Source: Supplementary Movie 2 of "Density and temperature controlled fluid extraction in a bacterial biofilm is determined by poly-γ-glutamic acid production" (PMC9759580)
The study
The authors place a 3 µl droplet of Bacillus subtilis suspension on MSgg agar, a biofilm-promoting minimal medium, let it dry, and film the early hours of colony biofilm growth. Drying leaves more cells at the rim of the droplet footprint than inside it. They compare strains and temperatures.

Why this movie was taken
It is part of the basic description of the wild-type isolate NCIB 3610, grown at 38 °C; strain and temperature come from the text, not from a label. It is a close, short recording of part of one colony. Brightfield, a single grey panel with no fluorescent marker, taken from underneath through the agar on an inverted microscope. The printed clock runs from 0.0 to 9.9 s over 100 frames, about 0.1 s apart. Scale bar 100 µm. The age of the colony is not given for this movie; the series covers about the first 6 h. The frames carry no labels naming the regions.

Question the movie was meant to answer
Over a few seconds, is there any movement within the young colony, and if so, where is it and what form does it take?

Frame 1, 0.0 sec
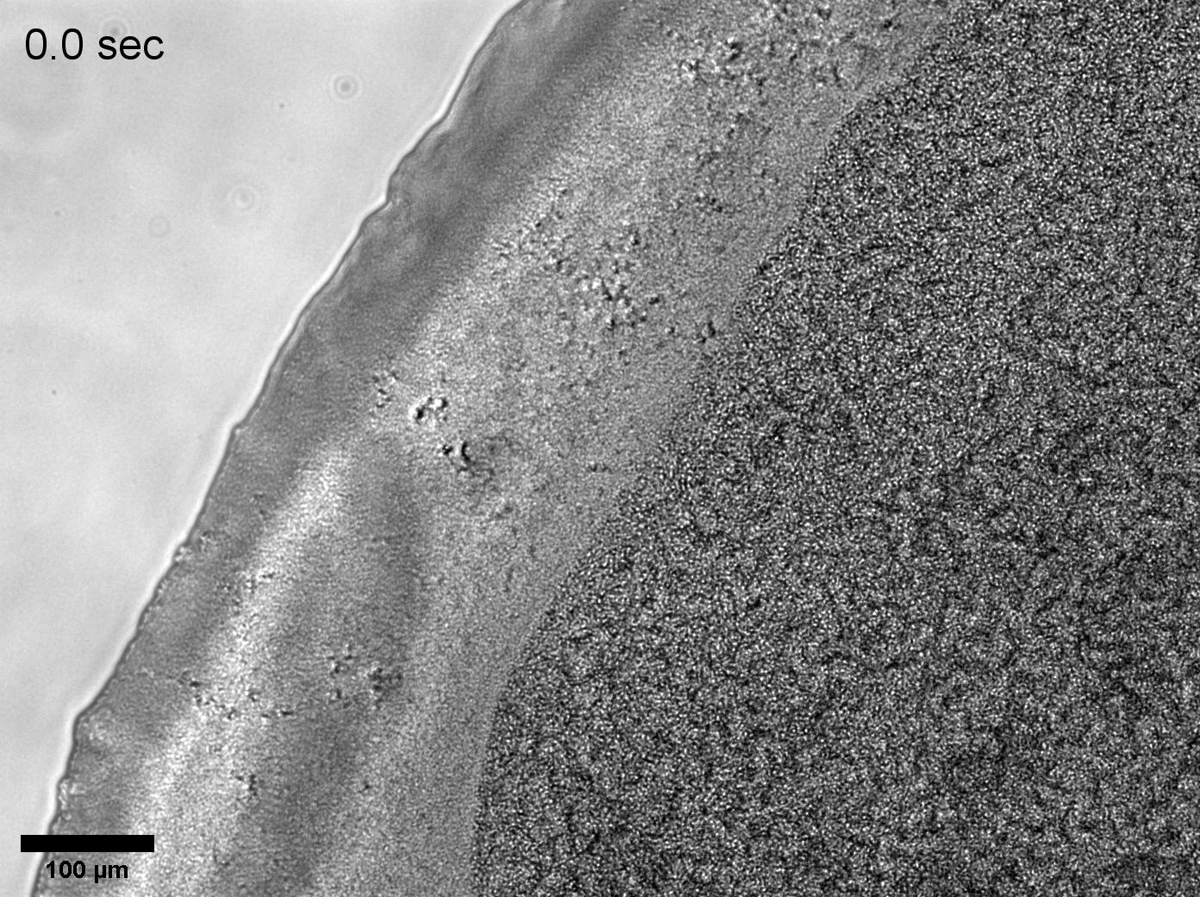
The subject is the margin of a young *Bacillus subtilis* colony on biofilm-promoting agar. NCIB 3610 cells are rods a few micrometres long that can swim or swarm with rotating flagella. In other work, as a biofilm matures, cells switch off motility, grow as chains and secrete a matrix of exopolysaccharide and TasA fibres. Crowding, attachment and the depth of the surface liquid also decide whether a flagellated cell can move. Ten seconds is too short for appreciable growth or matrix build-up, so this recording tests which cells are mobile now, and whether they move singly or collectively.

The colony has already divided into two territories. Beyond its sharp edge lies bare agar; inside is a fine-textured band roughly 250–300 µm wide, with scattered coarse clusters and broad light and dark swaths. This band is probably the crowded rim left by drying, its swaths suggesting uneven thickness. Across an abrupt boundary, the interior cells form a coarse, grainy field with faint mottling over tens of micrometres. That could reflect dense motile cells, locally aligned or clumped, but also static differences in packing, depth or focus. A single frame cannot show movement; the following frames must show whether the interior grain rearranges while the rim holds still.

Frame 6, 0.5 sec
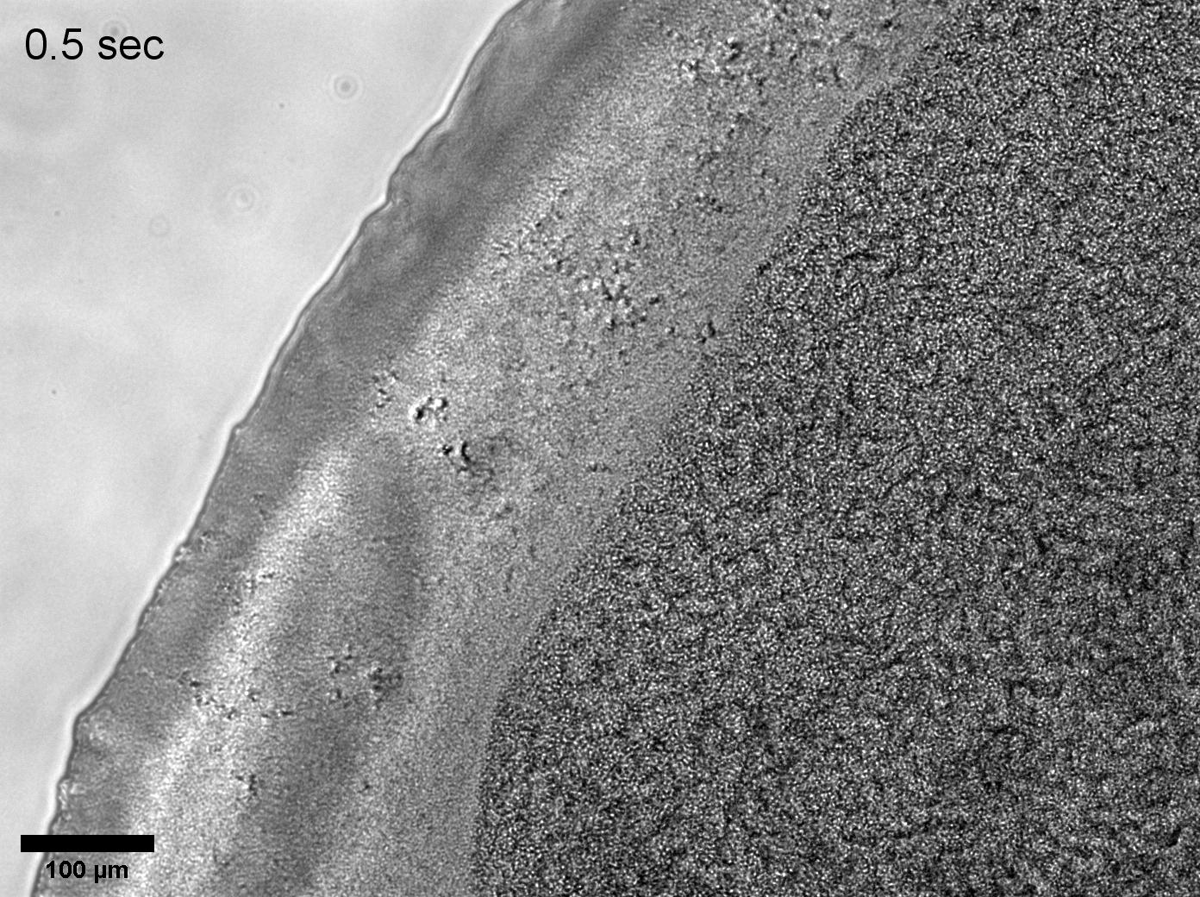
The interior cells are moving, while the rim holds still. Within half a second the interior grain reorganises: short dark streaks a few tens of micrometres long, each spanning many cell lengths, emerge among the cells, and one persists for about 0.3–0.4 s before dissolving. Neighbouring grain also drifts together over roughly 20 µm, typically at 3–4 µm/s, and these drifts curl into small swirls some 35–70 µm wide, turning either way. Averaged over the interior they nearly cancel, leaving about 0.3 µm/s, so there is no common stream.

Growth is far too slow to do this, Brownian jitter should not move neighbours together, and bulk drift would carry the pattern along intact. The likely driver is flagellar swimming in a dense, wet layer, where cells push and drag one another. The group motion is slow, however: in other work dense *B. subtilis* suspensions swim collectively at 50–60 µm/s (PMC6203773). Crowding or drag may hold the cells back, though single cells could move faster than the grain they form. The streaks may be aligned cells, gaps or brief jams.

In the rim, every coarse cluster keeps its place and the boundary does not shift, so cells there are probably jammed, attached or non-motile.

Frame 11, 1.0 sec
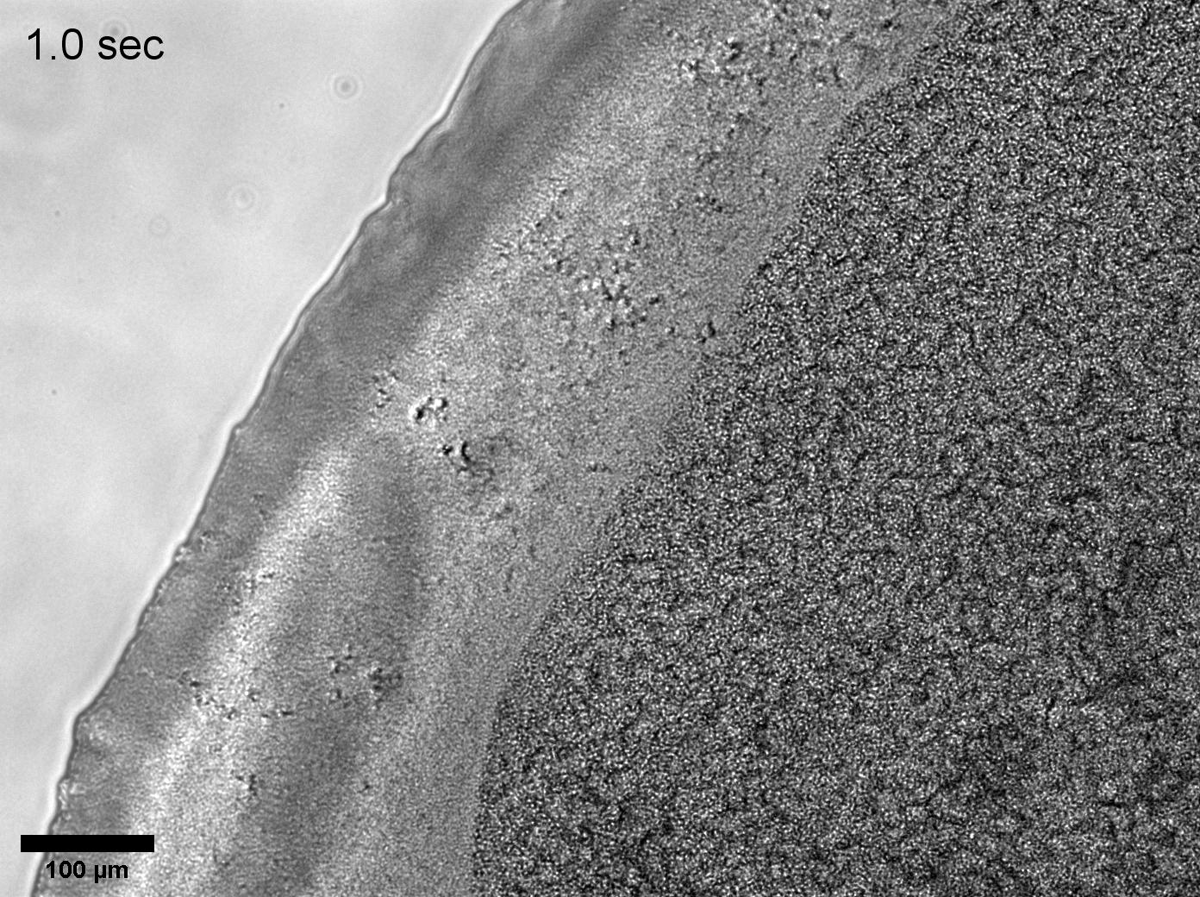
The interior cells keep circulating in small swirls without joining into a stream, so the activity looks sustained rather than a single disturbance. Over this half second the dark streaks seen at the start have mostly given way to others, and a curved one in mid-interior stays nearly in place for about 0.3–0.4 s before fading. One swirl about 40 µm inside the boundary has kept the same sense of turning since about 0.2 s, with cells around it drifting at up to roughly 4 µm/s.

At that pace a group shifts only 1–2 µm during a streak's life, so streaks appear to stay put because the flow is slow. They probably fade because cells turn, change depth or slip past one another, not because a pack has swum away. Each swirl also covers only a small part of a turn per second, so it is a passing pattern of drift rather than cells circling a centre.

The grain changes close to the boundary, yet the boundary and the rim's clusters hold their positions. The moving cells do not visibly push or invade the rim on this timescale, consistent with a jammed or attached rim.

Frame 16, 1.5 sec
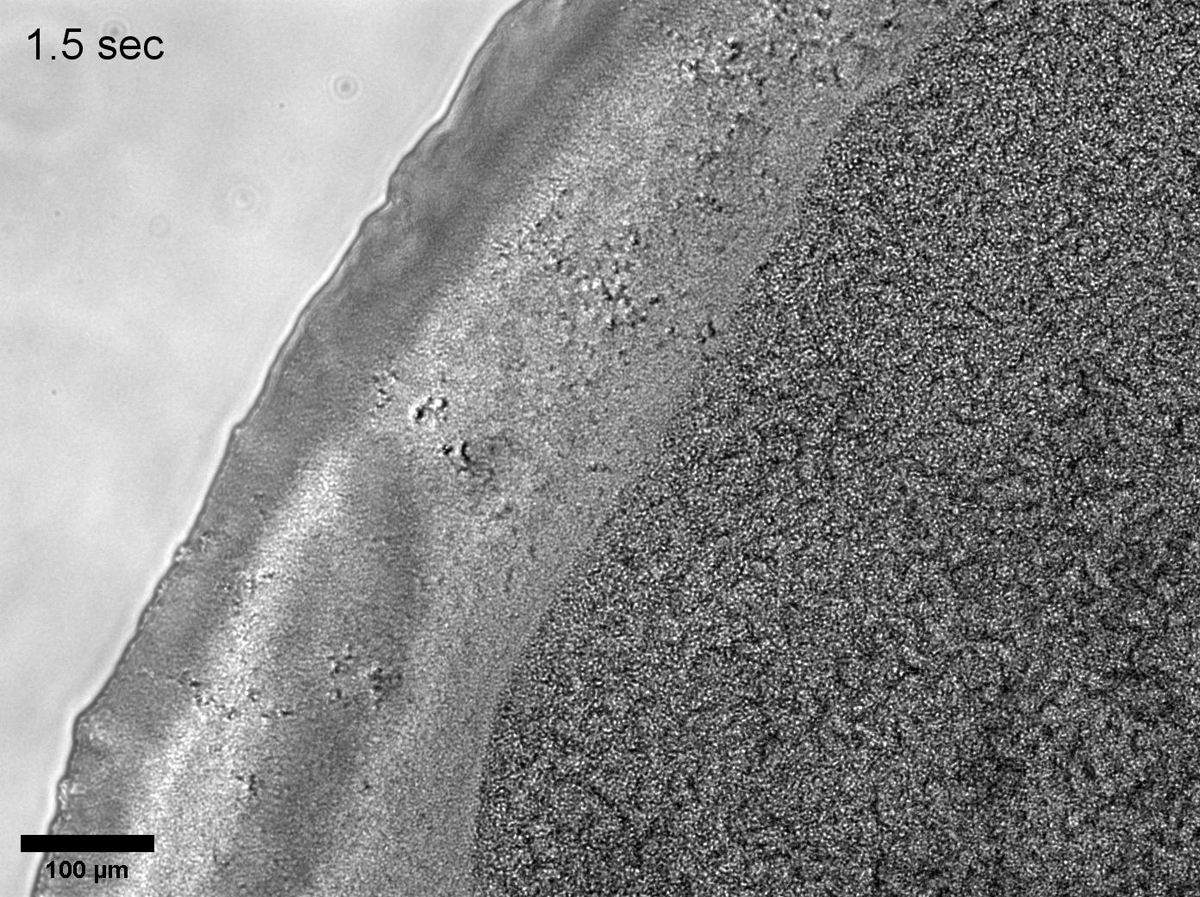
The interior cells keep swimming at the same pace, and the motion now separates into two timescales. The fine dark streaks turn over as before: one short, upright streak deep in the interior holds its place for about 0.2 s and is then lost as the cells around it rearrange. A broader dark patch nearby, roughly 50–70 µm across, stays in about the same place for the whole half second while the grain inside it changes.

The cells therefore seem to reshuffle locally faster than any larger crowd disperses or is carried away. The patch may be a thicker or denser part of the layer through which cells pass, although uneven depth or focus could also darken it. Its staying put argues further against bulk flow of the liquid through this part of the interior.

The rim's clusters and the boundary remain fixed, so the mobile and immobile populations still show no visible exchange.

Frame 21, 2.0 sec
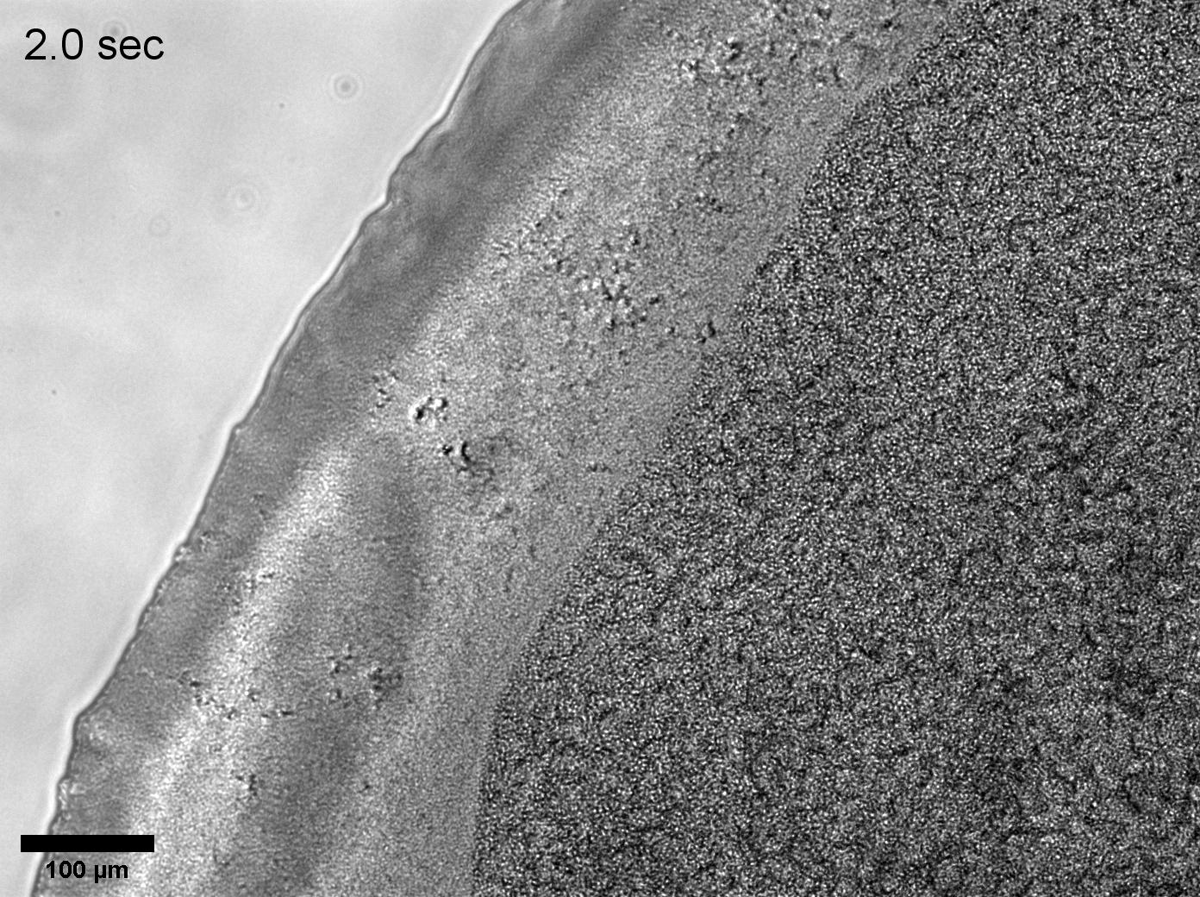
The interior cells keep circulating with no change of pace and no build-up toward larger coherent flow. Deep in the interior, two small swirls with centres roughly 35–40 µm apart turn in opposite senses, each drifting at about 3–4 µm/s, as expected when neighbouring groups of swimmers stir the same thin layer. One short, slightly curved group stays in nearly the same place from 1.5 to about 1.9 s and has largely lost its outline by 2.0 s, again a lifetime of a few tenths of a second.

The broad dark patch beside it is still in place, now about a second after it was first followed. That alone does not show cells passing through it, because the local drift is only about 3 µm/s and would carry a crowd just a few micrometres in that time. The patch could be a slowly drifting crowd, a thicker part of the layer, or a local pile-up of cells. In other work, *B. subtilis* swarms form dark jams and multilayered islands where crowded cells pile up (PMC7963483).

The rim cells and the boundary remain still.

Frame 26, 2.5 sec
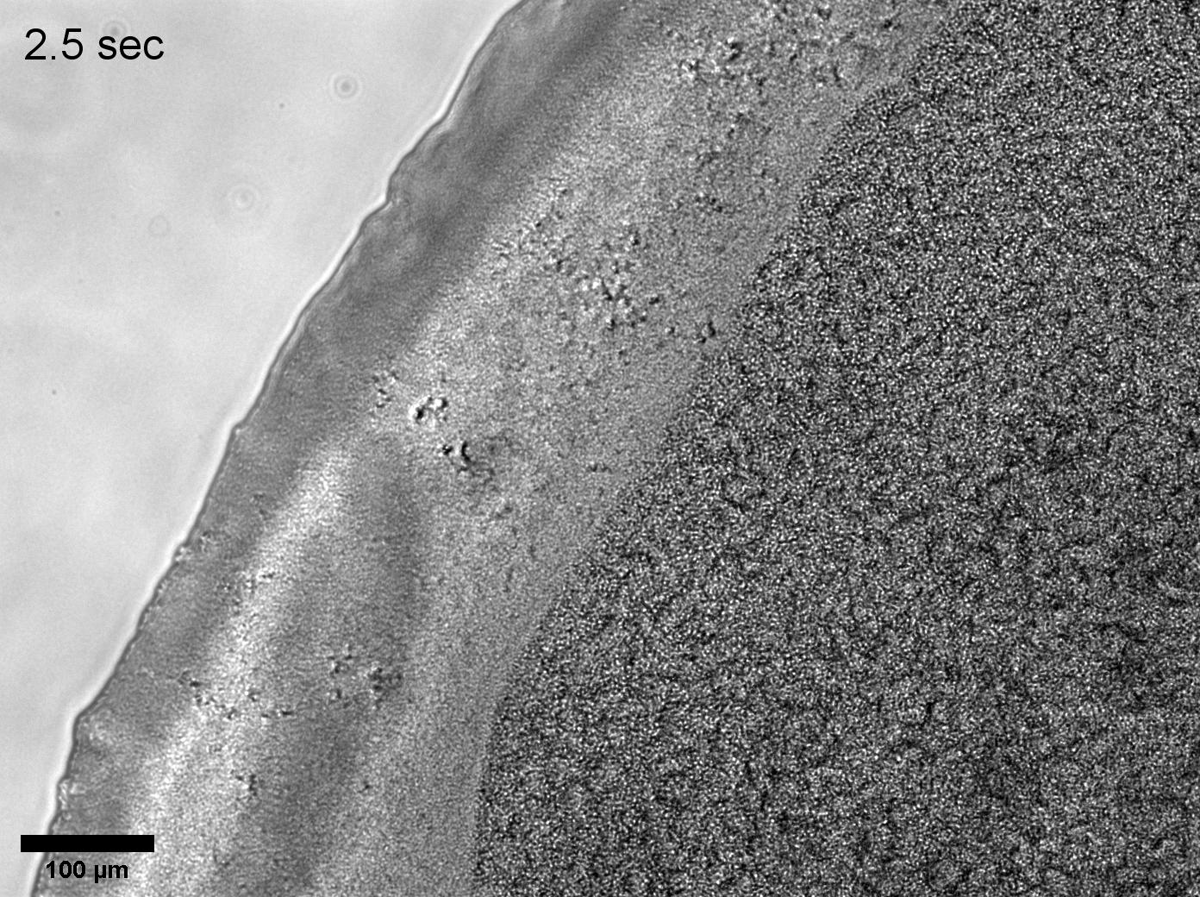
The interior cells keep circulating at an unchanged pace, with short dark streaks forming and dissolving and no common heading emerging. The broad patch followed earlier is still in place at 2.5 s, now for about 1.5 s. It is one of several dark regions deep in the interior. Another, roughly 190 µm from it, also stays put while its fine streaks change shape. A third, roughly 140 µm away, darkens markedly after about 2.0 s.

A region that darkens within half a second is unlikely to be a fixed unevenness in the agar. Cells have probably gathered or piled up there, making the layer locally thicker or denser. A swirl some 50 µm wide turns beside one of the regions at up to about 4 µm/s, so cells in its neighbourhood are still moving rather than stuck.

The streaks are most conspicuous in and around these darker regions and less so in parts of the interior nearer the rim, where cells may be less crowded, though contrast alone could exaggerate the difference. The rim's clusters and boundary remain fixed.

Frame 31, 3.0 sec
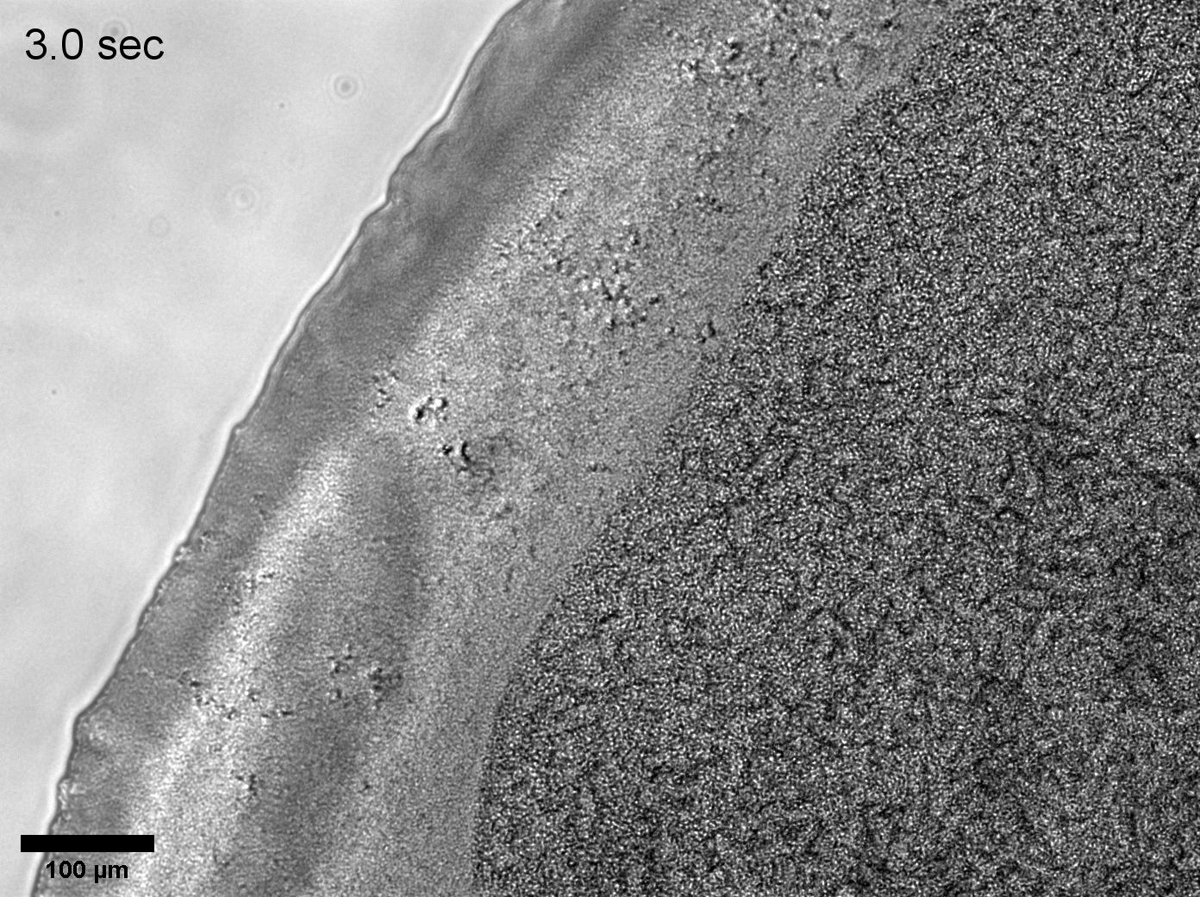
The interior cells keep circulating without any wider bout of order. A few long dark streaks, some about 50 µm, catch the eye from about 2.8 s, and a few neighbouring ones lie roughly parallel. Yet dark streaks across the interior only recover from a sparse spell between about 2.0 and 2.7 s to their usual abundance. Groups also drift no faster than before, and neighbourhoods are no more aligned. The rim's clusters stay equally sharp, so focus has not shifted either.

One V-shaped group appears about 2.7 s, is sharpest near 2.9 s and is fading by 3.0 s, so turnover remains fast. About 45 µm inside the boundary, a small swirl turns with cells drifting around it at about 5 µm/s. Swirls can therefore form fairly close to the still rim, although the drift in the last few tens of micrometres is slower, about 2 µm/s. Drag from the immobile cells or a thinner film there could slow it.

The darker regions still hold their places, and headings differ between neighbourhoods. The rim and its boundary stay fixed.

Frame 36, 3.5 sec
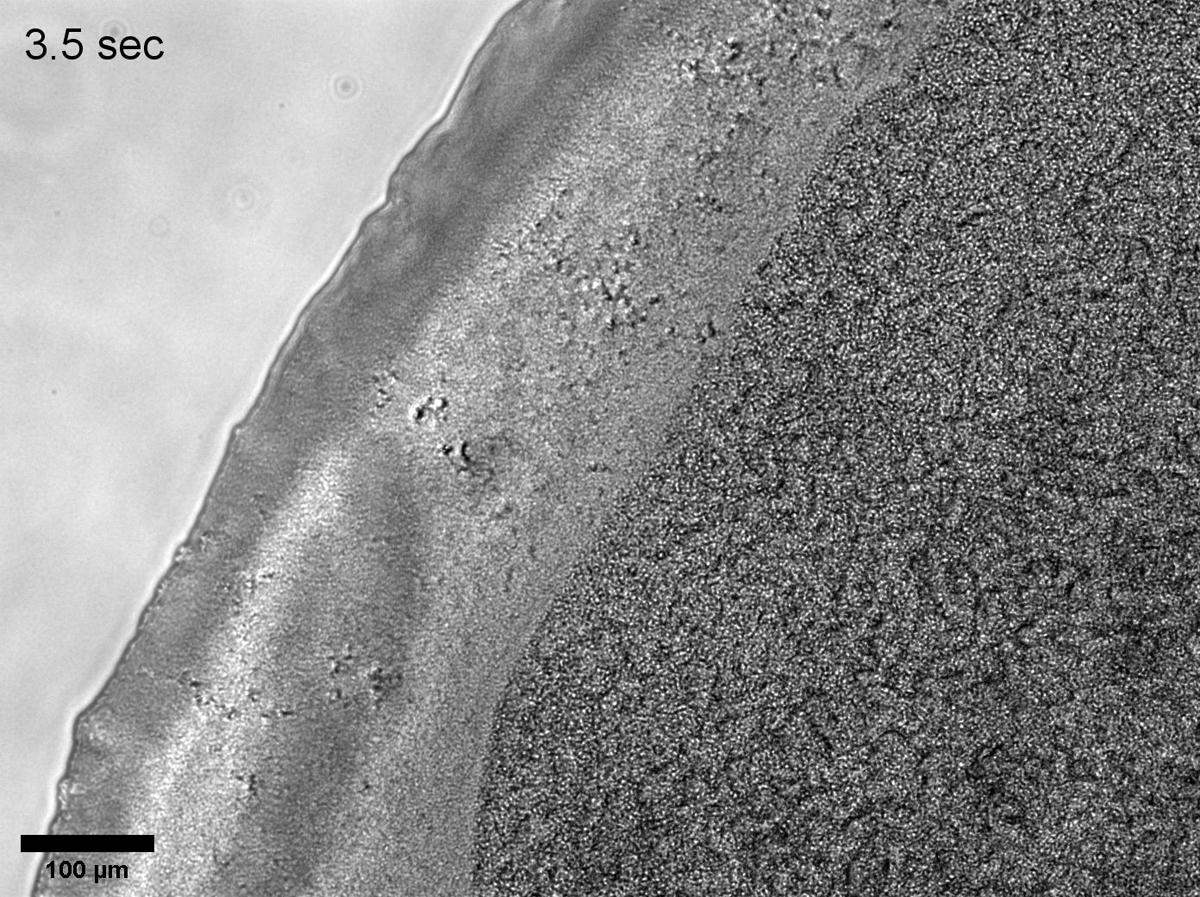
The interior cells hold the same steady state of small, short-lived swirls. One roughly 50 µm dark streak deep in the interior remains near the same place through about 3.2 s, changing its outline, and has broken up by 3.5 s, leaving mostly shorter, curved streaks around it. About 140 µm inside the boundary, a swirl some 55 µm wide turns with cells drifting around it at about 5 µm/s.

The dark streaks should not be read as moving lanes. They are about as common where the grain drifts quickly or shears as where it barely moves, so they do not mark jets or the seams between swirls. They may instead be brief alignments, gaps or pile-ups in the crowded layer. The drift itself shows how far cells act together: neighbours move alike over about 20 µm, and beyond roughly 40 µm they move independently. Collisions, turning and flows stirred by flagella probably keep coordination from spreading further.

The rim's clusters and the boundary still hold their positions, so the stirring does not visibly mobilise the rim cells.

